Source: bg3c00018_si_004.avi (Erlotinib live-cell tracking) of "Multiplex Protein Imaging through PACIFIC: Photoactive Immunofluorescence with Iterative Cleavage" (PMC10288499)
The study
The authors develop a multiplex immunofluorescence method using photocleavable dye-labelled antibodies. They combine it with live-cell tracking of U87 human glioblastoma cells, to compare each cell's movement with its levels of EGFR-PI3K-AKT pathway proteins.

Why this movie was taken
It belongs to a set with untreated controls and other inhibitors. Cells were seeded in a 35 mm dish, given fresh medium with drug (here probably the EGFR inhibitor erlotinib) the next day, and imaged in an incubator every 2 min for 16 h; the file has 474 frames. Single panel. Cells appear grey on black; no fluorescent marker is described for the live imaging. Circles and coloured lines are overlays from the tracking software TrackMate (Fiji): circles appear to mark cells detected in that frame, lines their trajectories. Whole trajectories are drawn in both the first and last frames. The meaning of the line colours is not stated. No clock or scale bar.

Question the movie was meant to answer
How do individual U87 cells move under this treatment, and how direct or confined are their paths?

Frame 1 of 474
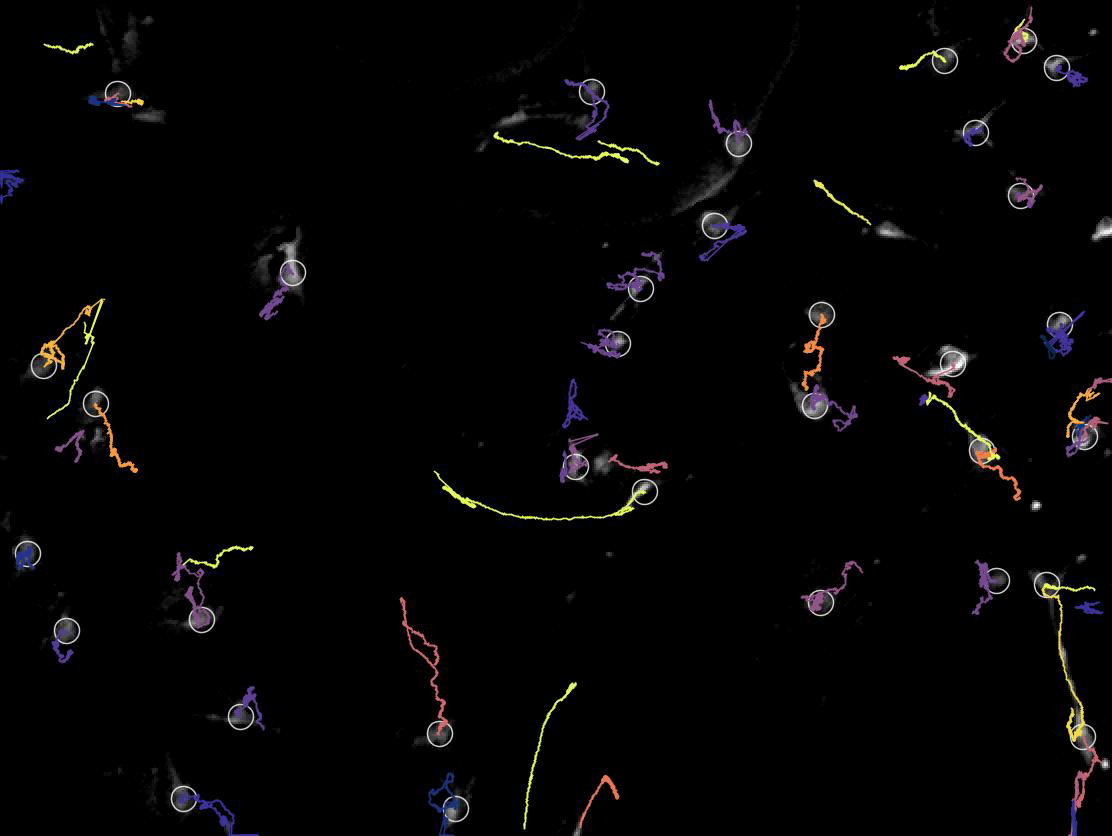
U87 glioblastoma cells, seeded sparsely enough that many crawl alone, make up this system. Such cells generally migrate by extending an actin-driven process, gripping the substrate through integrins, then contracting with myosin to pull the nucleus and rear forward. Growth factor binding to EGFR normally activates PI3K, whose lipid product PIP3 recruits AKT and helps guide Rac-driven protrusion at the leading edge. Erlotinib, probably the drug here, blocks EGFR's kinase. However, U87 cells are known to lack functional PTEN, the phosphatase that removes PIP3, so AKT signalling may persist and cells may respond unequally.

At the start, the cells are attached and differ in shape: several are spindle-shaped with tapered ends, suggesting a polarised front-rear axis, while others appear compact, though faint, thin lamellae could be lost in the black background. The overlaid paths belong to the whole recording, so they already preview its outcome: many cells double back within a few cell lengths, while a minority travel long, nearly straight or gently curved routes. Motility therefore persists but is uneven, with most cells turning often and a few probably holding one polarity axis. Without the control, none of this can be credited to EGFR inhibition, and some long paths may join detections of different cells.

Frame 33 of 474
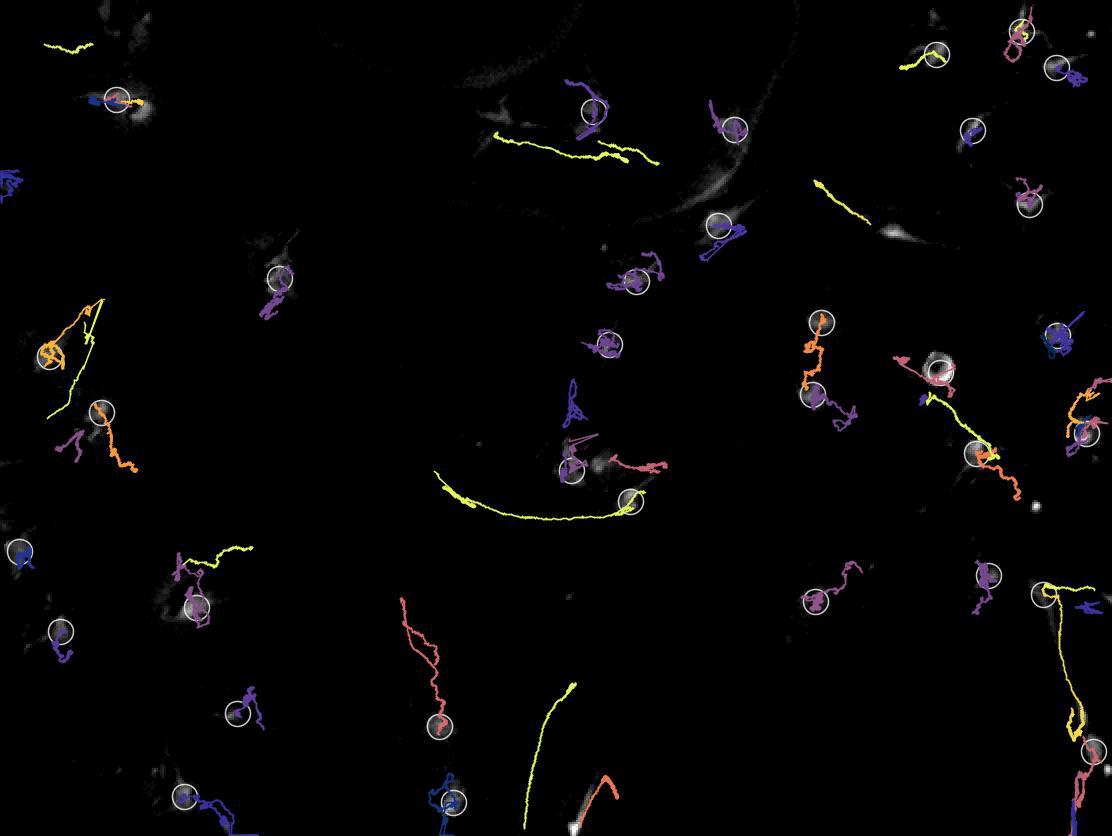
Over this first hour or so, most cells hold their ground: their bodies shift by about a cell width or less, as expected if protrusions keep competing and none wins for long. The cell at the start of the long arc has covered only a small part of it, so that fast, straight travel comes later.

The clear exceptions are two cells that lose their elongated shape. The bright, elongated cell right of centre keeps its tapered ends for most of the interval, then pulls them in over roughly the last 15 minutes and becomes a compact, bright-rimmed round body. At upper left, an undetected elongated cell thickens and gathers into a bright, compact body over about the same time. Both are probably mitotic rounding, in which CDK1 activity dismantles focal adhesions while RhoA-driven myosin and internal pressure stiffen the cortex. Detachment or early death could look similar; two daughters would settle it. If this is mitosis, crawling pauses for reasons other than the drug.

A bright spindle cell nearby also carries no detection circle, so the tracks miss some cells.

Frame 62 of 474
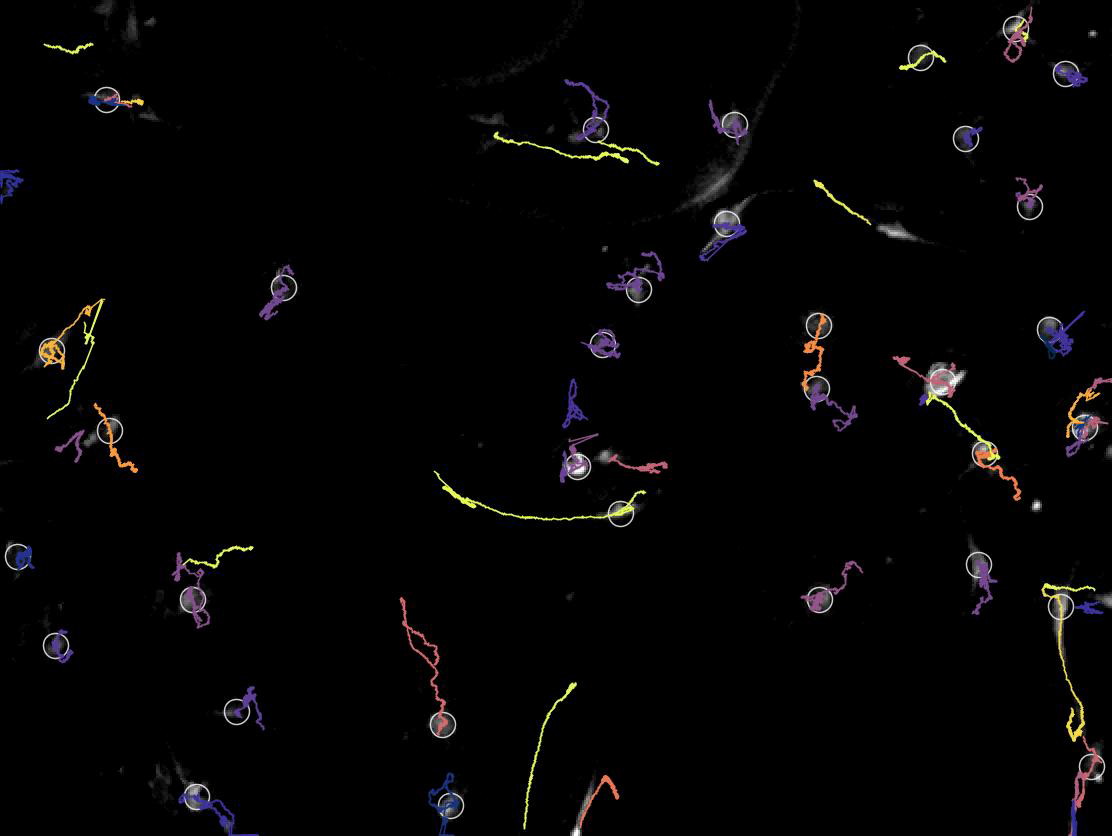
The two rounded cells part ways. The undetected one at upper left stays compact for only a few minutes of this interval, then by about 15 minutes shows two adjoining bright lobes, which flatten and draw out. This fits cytokinesis after mitotic rounding, though the lobes overlap and their separation has still to be seen.

The rounded cell right of centre instead regains an irregular outline, so its compaction was reversible. It remains ring-like for about 15 minutes, puts out a short process, and then stays bright and broad without travelling far. Adhesions are probably reforming as cortical tension falls and actin protrusion resumes. Re-spreading makes death less likely, but two daughters cannot be resolved, so brief rounding without division remains possible.

The cell near the inner end of the long arc gathers from a spread shape into a bright, round body within about 10 minutes and stays so from about 15 minutes onward; mitotic rounding is likely, its fate open.

Elsewhere, most cells still shift by a body width or less. The spindle cell in the upper centre lengthens along its axis, with thin processes at both ends, yet its body barely advances: opposing adhesions probably hold it in balance. The long-arc cell has only begun to move.

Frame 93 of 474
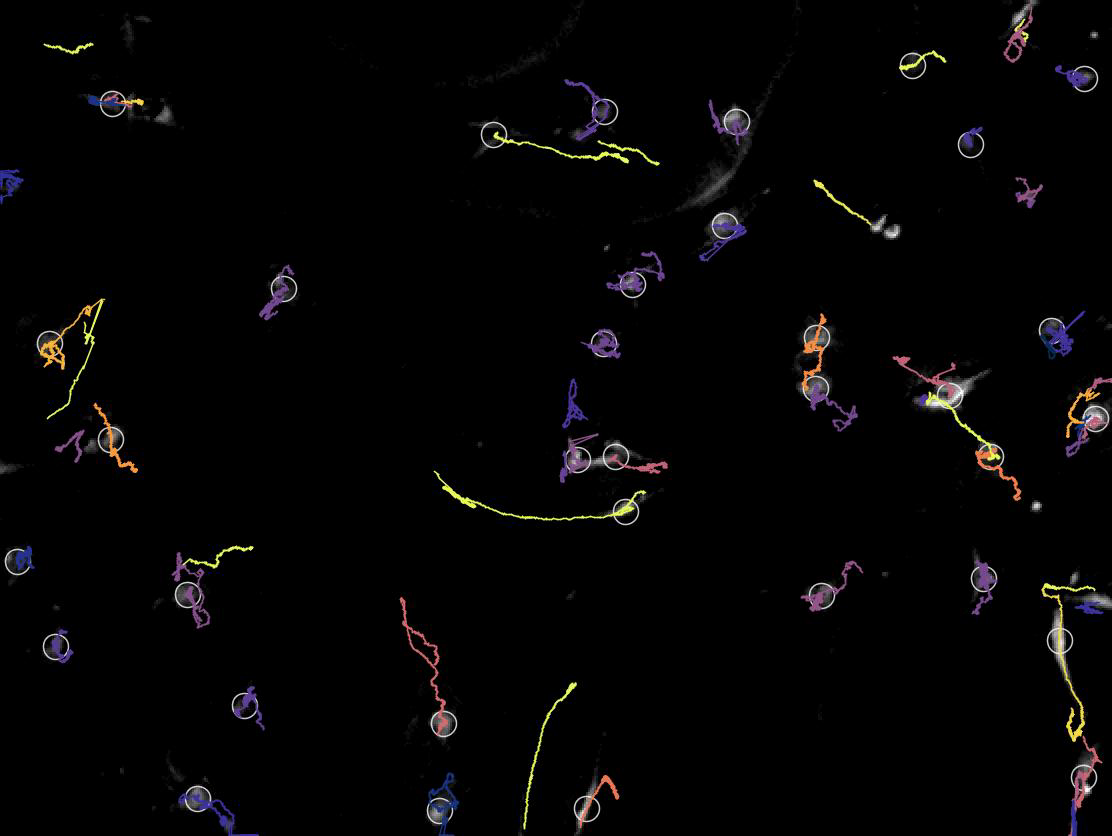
Two cells come through rounding as pairs, so cycling continues here. The bright spindle cell that the tracker had missed keeps its long axis for about 35 minutes, pulls in its ends and is round within about 8 minutes. It holds that shape for about 16 minutes; then the single body becomes two of similar size within 2 minutes, as an actomyosin ring would cleave it. Large apoptotic blebs could imitate a doublet, so re-spreading would be the test.

The compact cell at the inner end of the arc stays round for about an hour in all, until a second body appears beside it about 20 minutes into this interval. The two then stretch apart and end about one and a half body widths from each other, still joined by a thick strand. This fits cytokinesis with a lasting bridge; one cell re-extending in two directions is less likely. At upper left, the two lobes seen earlier are now separate bodies linked by a thin strand, which supports that division too.

The earlier rounded cell right of centre keeps re-spreading and grows a tapered process, so it is not dying, but no pair has appeared.

At the lower right, an elongated cell glides along its axis for more than a body width, suggesting one stable front. Most others, including the long-arc cell, stay nearly in place.

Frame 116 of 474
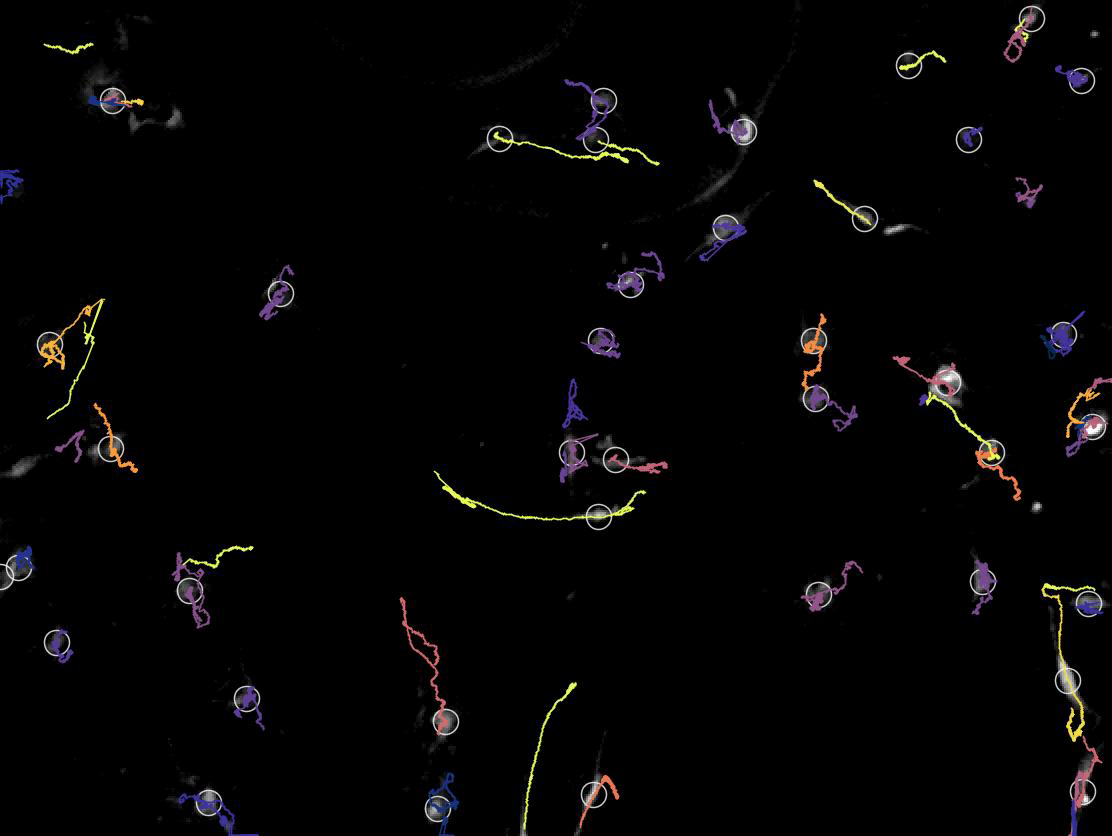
The division of the missed spindle cell now looks convincing: within about 10 minutes the two bright bodies start to elongate, and by the end they are separate, tapered cells heading in opposite directions along one line. Apoptotic blebs would not re-spread this way. Daughters probably rebuild adhesions and protrude away from each other while the last bridge between them thins. Tracking picks up one daughter only near the end of the interval, so that straight path begins as post-division separation.

The pair above the arc follows the same course more slowly. The strand between them thins and parts shortly before the end, leaving one body in place and an elongated one beginning to draw away. At upper left, the detected cell beside the earlier pair gathers into a bright round body about 20 minutes in and stays so; it may be entering mitosis.

The cell right of centre that rounded earlier withdraws its processes over about 25 minutes and becomes a bright ring again. A second rounding within about three hours, with no pair seen, weakens a reading of the first as mitosis; repeated contraction or weak adhesion is likelier.

The lower-right cell keeps gliding, with a thin tail behind, consistent with slow rear release. The long-arc cell has now begun steady travel, about one body width. Most others stay confined.

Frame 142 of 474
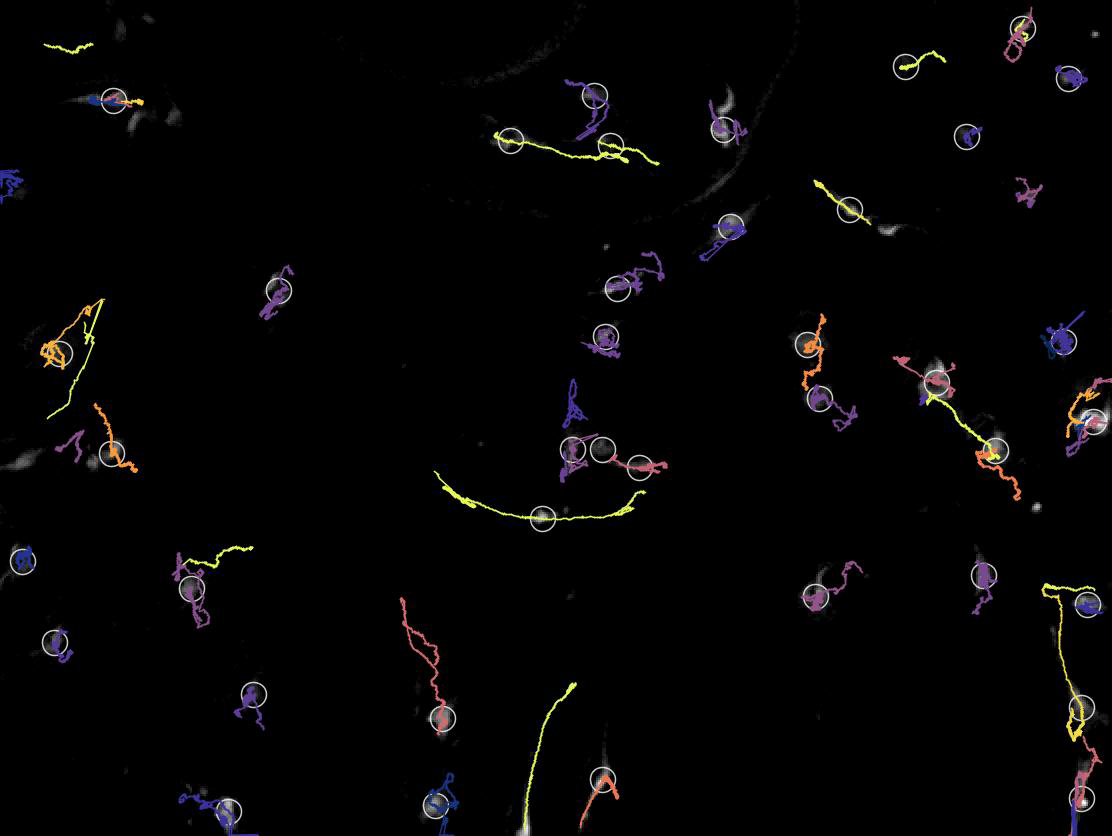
Division and directed travel now run side by side. At upper left, the cell that had rounded holds its compact shape for about 50 minutes in all, then splits into two lobes within about 6 minutes and begins to draw out along one axis. Near the top, a bright cell that was compact at the start changes within about 8 minutes into a round body with an elongated partner joined by a narrow waist; this is probably also a division, though one thick protrusion could look similar. Above the arc, the pair that had just parted moves from about 1.8 to 2.8 body widths apart, nearly all by the right-hand cell, so its straight path is post-division separation.

The long-arc cell covers roughly two body widths in about 50 minutes at a fairly steady pace, as if adhesion turnover at the front and release at the rear are balanced around one leading edge. The lower-right cell also moves on about a body width, its tail now short and faint.

The repeatedly rounding cell right of centre stays bright and compact for about 20 minutes, then broadens and dims, with no pair in view; reversible contraction fits, though a division hidden by overlap remains possible.

Of the first two daughters, the tracked one crawls less than a body width and its sister barely moves.

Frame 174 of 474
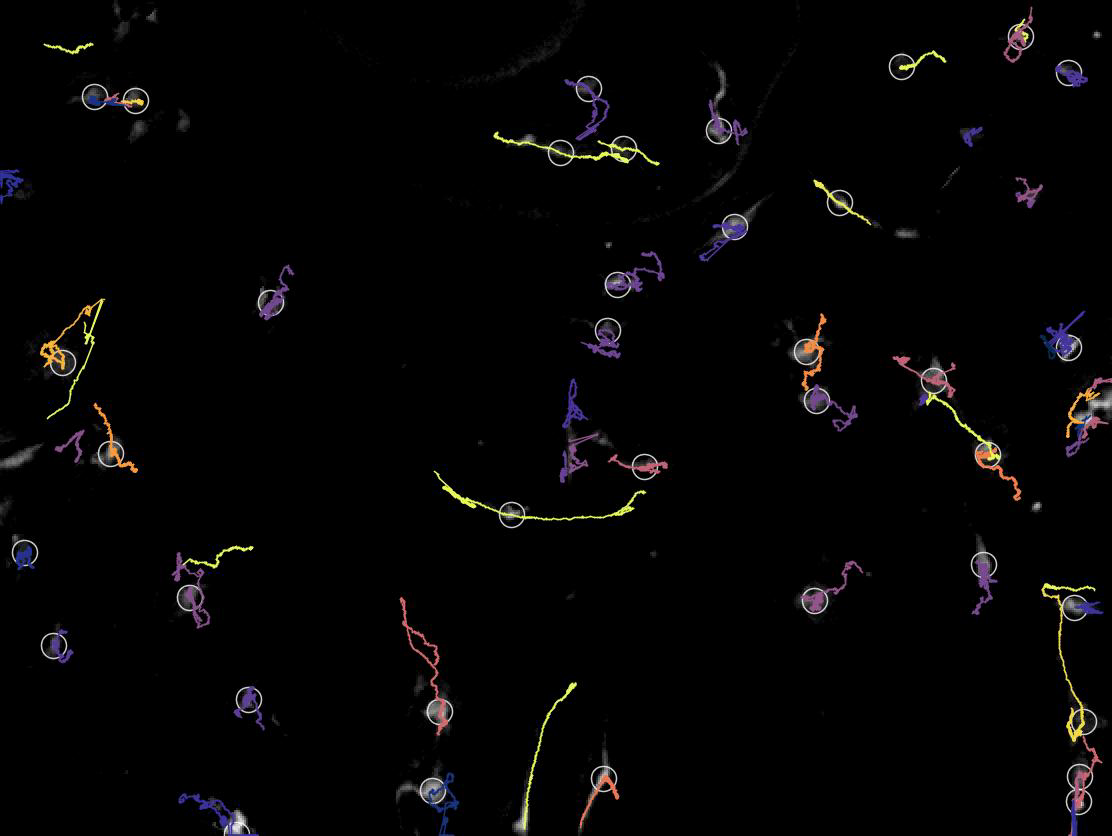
A directed run in the upper centre probably starts with a division. The cell there draws its body into a bright, rounded mass by about 20 minutes, and within about 4 minutes around mid-interval this becomes two adjoining bodies. The dimmer, tracked one moves off toward the neighbour ahead and covers about two body widths over the hour, fastest as the two part; the brighter one follows as a short spindle. A second, overlapping cell coming free could look similar. The neighbour moves off the same way, only more slowly.

At upper left, the two lobes of the cell that split earlier become separate bodies about one and a half body widths apart, and tracking now follows both, so that pair is very probably daughters. The paired detections at lower right sit at either end of one elongated cell and do not show a division.

The lower-right glider stalls near other cells, shifting little more than half a body width; its front may have lost dominance or been inhibited by contact. The long-arc cell also slows, then speeds up in the last 10 minutes, so its earlier pace was not fixed.

The first daughters keep separating as the static sister elongates. Beside the repeatedly rounding cell, a dim second body begins to show. Below it, another cell extends a long thin process, but its body follows only slightly.

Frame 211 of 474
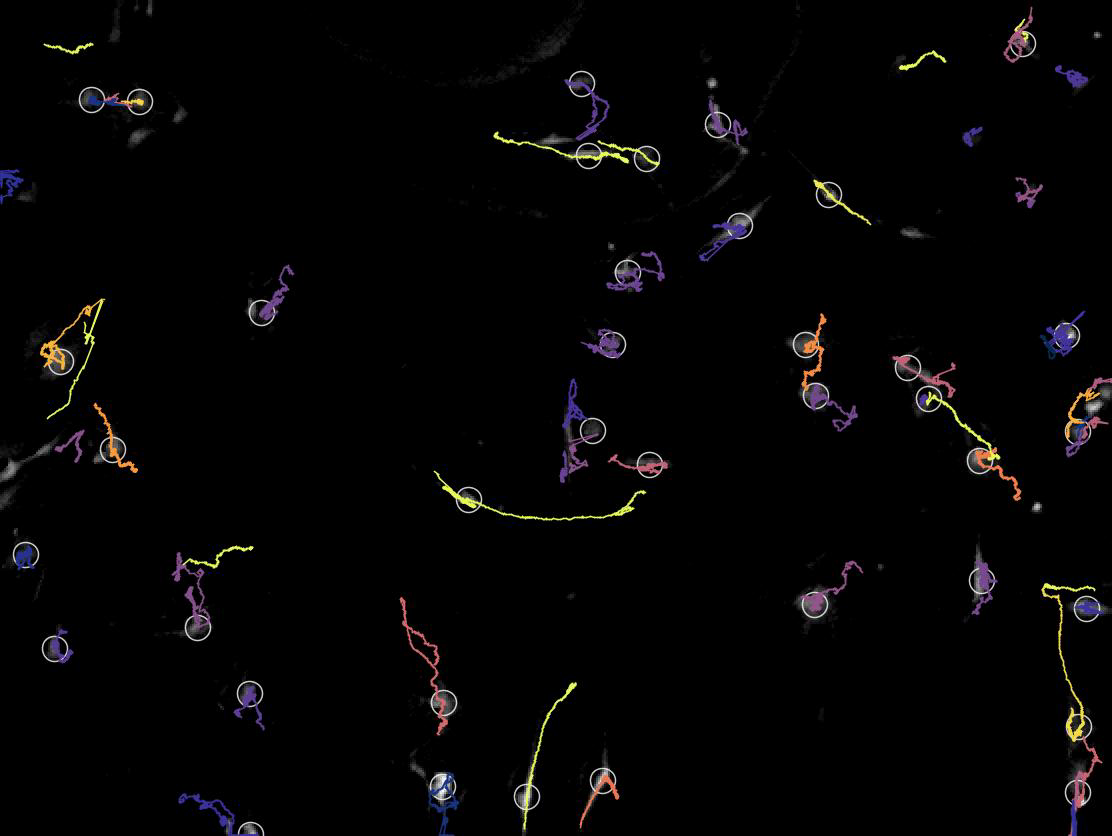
Directed runs begin and fade at different times in different cells. The repeatedly rounding cell right of centre, confined until now, stretches and then moves about a body width away, most of it in the last 20 minutes. It leaves a dim body that the tracker picks up near the end and a brighter segment trailing between the two. So this patch held more than one cell: either a division hidden by overlap, or neighbours that its bright, rounded form had covered.

The long-arc cell advances about two body widths but slows steadily, almost stopping by the end, so its front probably loses dominance gradually, by weaker protrusion or firmer adhesion. In the upper centre, the following cell slows too while its neighbour keeps gliding; the bright body behind it remains a separate spindle, as expected for a sister cell. At the bottom edge, another cell starts travelling steadily along its long path.

Nearby, a cell with a curved process brightens and becomes compact about 30–40 minutes before the end, then stays so. Mitotic rounding is possible, but no daughters are visible.

The lower-right pair returns to one detection. Near the centre, one detection jumps between two faint patches, so that zigzag path probably reflects tracking, not crawling. Most other cells remain confined.

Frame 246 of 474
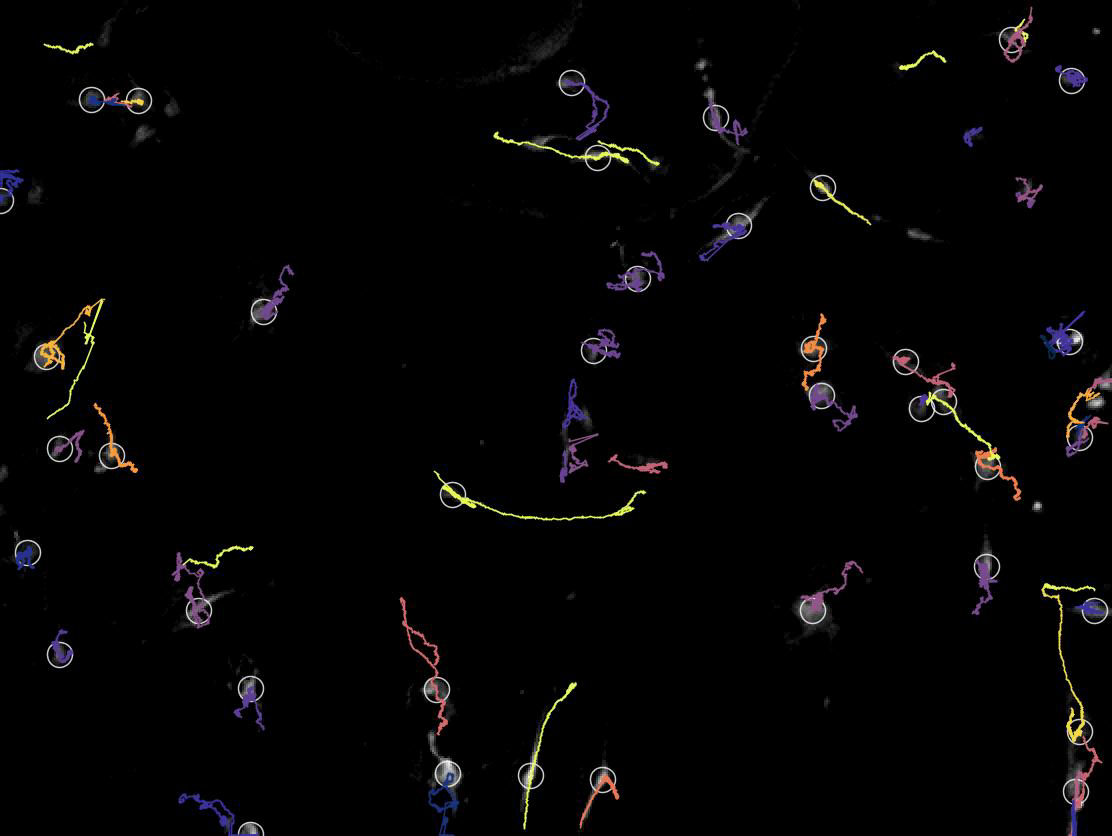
The runs that stood out earlier are now fading, so this is mostly an hour of spreading and probing. The long-arc cell creeps on less than a body width. The bottom-edge cell advances under one body width and slows almost to a stop. The upper-centre pair barely moves, and the leader loses its detection at the end. The spindle body behind them drifts the other way, as a separate cell would.

Right of centre, the patch left by the repeatedly rounding cell resolves into three bodies. The cell that ran away now sits still; a dim body stays where the patch was; and the bright segment that trailed between them gathers into a compact cell of its own, beginning to slip away from the dim one. The new close pair of detections marks these last two, so they are distinct cells, though it is not shown which of them are sisters.

In confined cells, protrusion continues without much transport. The cell at lower left extends a bright process from about 35 minutes, yet its body only doubles back under a body width. The broad cell at lower right of centre spreads irregularly around a stationary body, as expected when several Rac-driven fronts compete.

The bright compact cell at the bottom stays so for over an hour, apparently keeping its process and showing no daughters, which makes mitosis less likely.

